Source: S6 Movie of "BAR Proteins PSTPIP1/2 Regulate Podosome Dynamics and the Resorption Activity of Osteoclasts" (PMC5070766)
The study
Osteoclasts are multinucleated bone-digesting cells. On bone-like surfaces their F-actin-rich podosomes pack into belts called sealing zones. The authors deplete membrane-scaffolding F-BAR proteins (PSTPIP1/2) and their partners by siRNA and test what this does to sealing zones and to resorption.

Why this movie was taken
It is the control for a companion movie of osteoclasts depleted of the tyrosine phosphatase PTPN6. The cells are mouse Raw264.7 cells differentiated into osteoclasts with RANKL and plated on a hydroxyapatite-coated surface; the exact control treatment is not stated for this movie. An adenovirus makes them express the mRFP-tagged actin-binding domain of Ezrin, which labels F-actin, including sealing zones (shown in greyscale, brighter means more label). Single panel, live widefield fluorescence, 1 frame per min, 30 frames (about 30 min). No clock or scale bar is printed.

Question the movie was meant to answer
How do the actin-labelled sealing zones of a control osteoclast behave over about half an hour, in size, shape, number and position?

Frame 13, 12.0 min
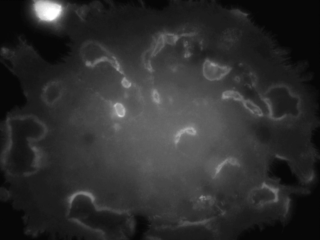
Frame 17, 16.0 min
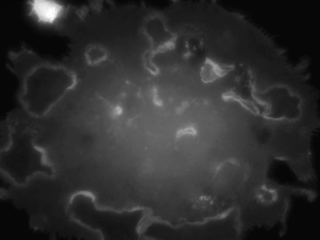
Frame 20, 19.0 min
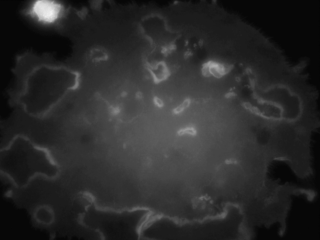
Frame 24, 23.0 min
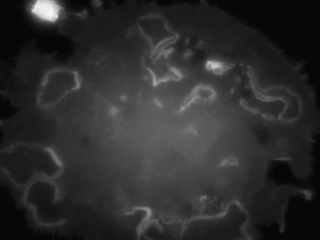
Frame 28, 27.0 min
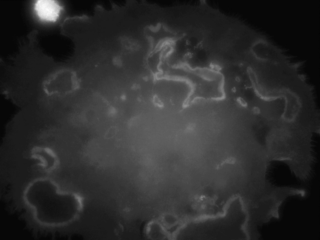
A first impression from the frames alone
One small ring seems to lose and regain its lumen repeatedly in the same place. This ring appears at about 11–12 min, is broken or filled around 16 min, is a ring again at 17–21 min, dims and fills at 22–23 min, reopens at 24–27 min and blurs again at 28–29 min. The three losses lie roughly 6 min apart while the site hardly moves. The notes record only the first renewal. Podosomes and cortical actin can oscillate in other cells, so a belt too small to expand might cycle between patch and ring. Three events are too few to establish a period.

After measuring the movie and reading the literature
Tiny osteoclast actin ring re-forms on one spot
In one control osteoclast, one very small actin ring (about 2 by 4 micrometres) lost its visible hole three times and regained it twice near the same spot within 18 minutes, a sequence seen in no other ring counted and too close to the resolution limit to tell a true cycle from ordinary opening, pinching and regrowth.

A test of periodicity, which the oscillator claim needs, cannot be run: one ring gives two intervals. The count also goes against a general behaviour. Among 26 small tracks with a hole at some time in four control cells, three scored two or more regains; two were a threshold flicker and a cell protrusion, leaving the ring that prompted the claim, 1 of 26.

Osteoclasts on mineral gather podosomes into actin rings, the sealing zones, which in control cells grow, join and collapse within minutes. In this movie a patch in the cell interior becomes a ring at 12 min, elongates, loses its hole by 15-16 min, is a smaller ring at its lower end at 17-19 min, is one-sided and then collapsed at 20-23 min, is a ring at 24-27 min, and is a filled patch at 28-29 min. Hole depth reaches 10.5, 5.5 and 5.7 grey levels in the three episodes and about zero between; simulated filled patches reach 0.4. Smoothing removes the second episode, and frames at 18-19 and 25 min are marginal. Losses start at 15, 20 and 28 min.

What is seen looks mostly like remodelling. At the first loss an arm fades and the lower end becomes the next ring, shifting about 4 pixels. At the second, the ring opens on one side, becomes a line and ends at half its intensity. A ring 3 pixels wide would show no hole even if empty. This reading has evidence against it: the hole is present at widths where it is absent in other frames, intensity is highest at 16 and 21 min when the hole is gone, and the last loss is a wide patch. Those fit filling. Focus is not fully excluded either: hole depth has a weak relation to sharpness (rho 0.43, p=0.07), although the ring is visible when the field is softest and lost at 22-23 and 28 min when it is above trend.

Two of three other control movies, S1 and S11, show one slower renewal near the same place by eye. The one knockdown movie opened has a tiny ring that persists; one cell cannot establish a dependence on PTPN6.

The source paper shows this cell in Fig 3C and plots rings that grow, shrink and occasionally regrow, calling it dynamic instability. Patch-to-ring assembly and rosette fission are known. What remains new is a single example. I hold ordinary remodelling near the resolution limit at about 65%, a favoured site at 15%, an imaging artefact at 13% and a true oscillator at 7%. Cause and mechanism are untested.

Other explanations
(1) True patch-ring oscillator (~7%). Needs a periodicity test on many cycles: cannot be run, only 2 intervals at 1 min sampling. For: intensity maxima coincide with hole loss at f17 and f22; spacing of 5 and 8 min is in the 5-8 min range of dendritic-cell podosomes. Against: 1 of 26 hole tracks; each loss differs in form; sealing-zone core periods on bone are ~100, 25 and 7 s.
(2) Focus, exposure or compression artefact (~13%). Needs a z-stack or focus-locked full-resolution frames: not available. For: valley-sharpness rho 0.43, p=0.07; below-trend sharpness at f17 and f30; a 1-3 px hole; some frames within renewed noise. Against: ring visible at f18-20 when sharpness is lowest by trend; lost at f23-24 and f29 when above it; neighbouring puncta not blurred at f29-30.
(3) Successive rings at a favoured site, e.g. a surface pit or adhesion residue (~15%). Needs a substrate image: none. For: S1 and S11 rings return beside the same dark bodies; the 4-px shift and the dim f24 patch. Against: the patch never fully disappears.

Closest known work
Nearest: PMC5070766 (source, opened): same cell; ring expansion, shrinkage and collapse plotted. Left as new: one tiny ring with repeated hole loss and regain, 1 case.
PMC5979552 (opened, passages): rings evolve from actin patches; osteoclast actin assemblies fuse and divide like actin waves. Same patch-to-ring step; no repeated cycle in the passages read.
PMC5765046 (opened, passages): podosome rosettes renew by fission in Src fibroblasts; resembles the arm-shedding at 16-17 min, but median 78 min between fissions and another cell type.
PMC1779809 (opened, passages): RAW-derived osteoclast sealing zones on bone reorganise within minutes; no hole cycling.
PMC9255968 (opened, passages): actin intensity oscillates in sealing-zone cores at ~100, 25 and 7 s; cores, not ring holes.
PMC10202956 (opened, passages): 5-8 min oscillation of dendritic-cell podosomes; single podosomes, not rings.
PMC3230604 (opened, passages): non-adhesive barriers of 0.9 um arrest ring expansion; supports site limits, no cycling.

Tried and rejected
Smoothing (sigma 0.7) erased the second hole and nearly erased the third, so detection depends on using unsmoothed pixels, a weakness. S11 at (128,128) was off-centre, redone at (133,116). The first positive-control simulation masked its own holes, redone. The first null lacked a positive control, replaced by a check. The first hole census picked up folds and its output was truncated, replaced by object tracking with inspection of its other multi-regain tracks and the S7 track; its three single-regain control tracks were not inspected. Narrowing as the sole cause was rejected because hole and width disagree at f16-22. Periodicity could not be tested.

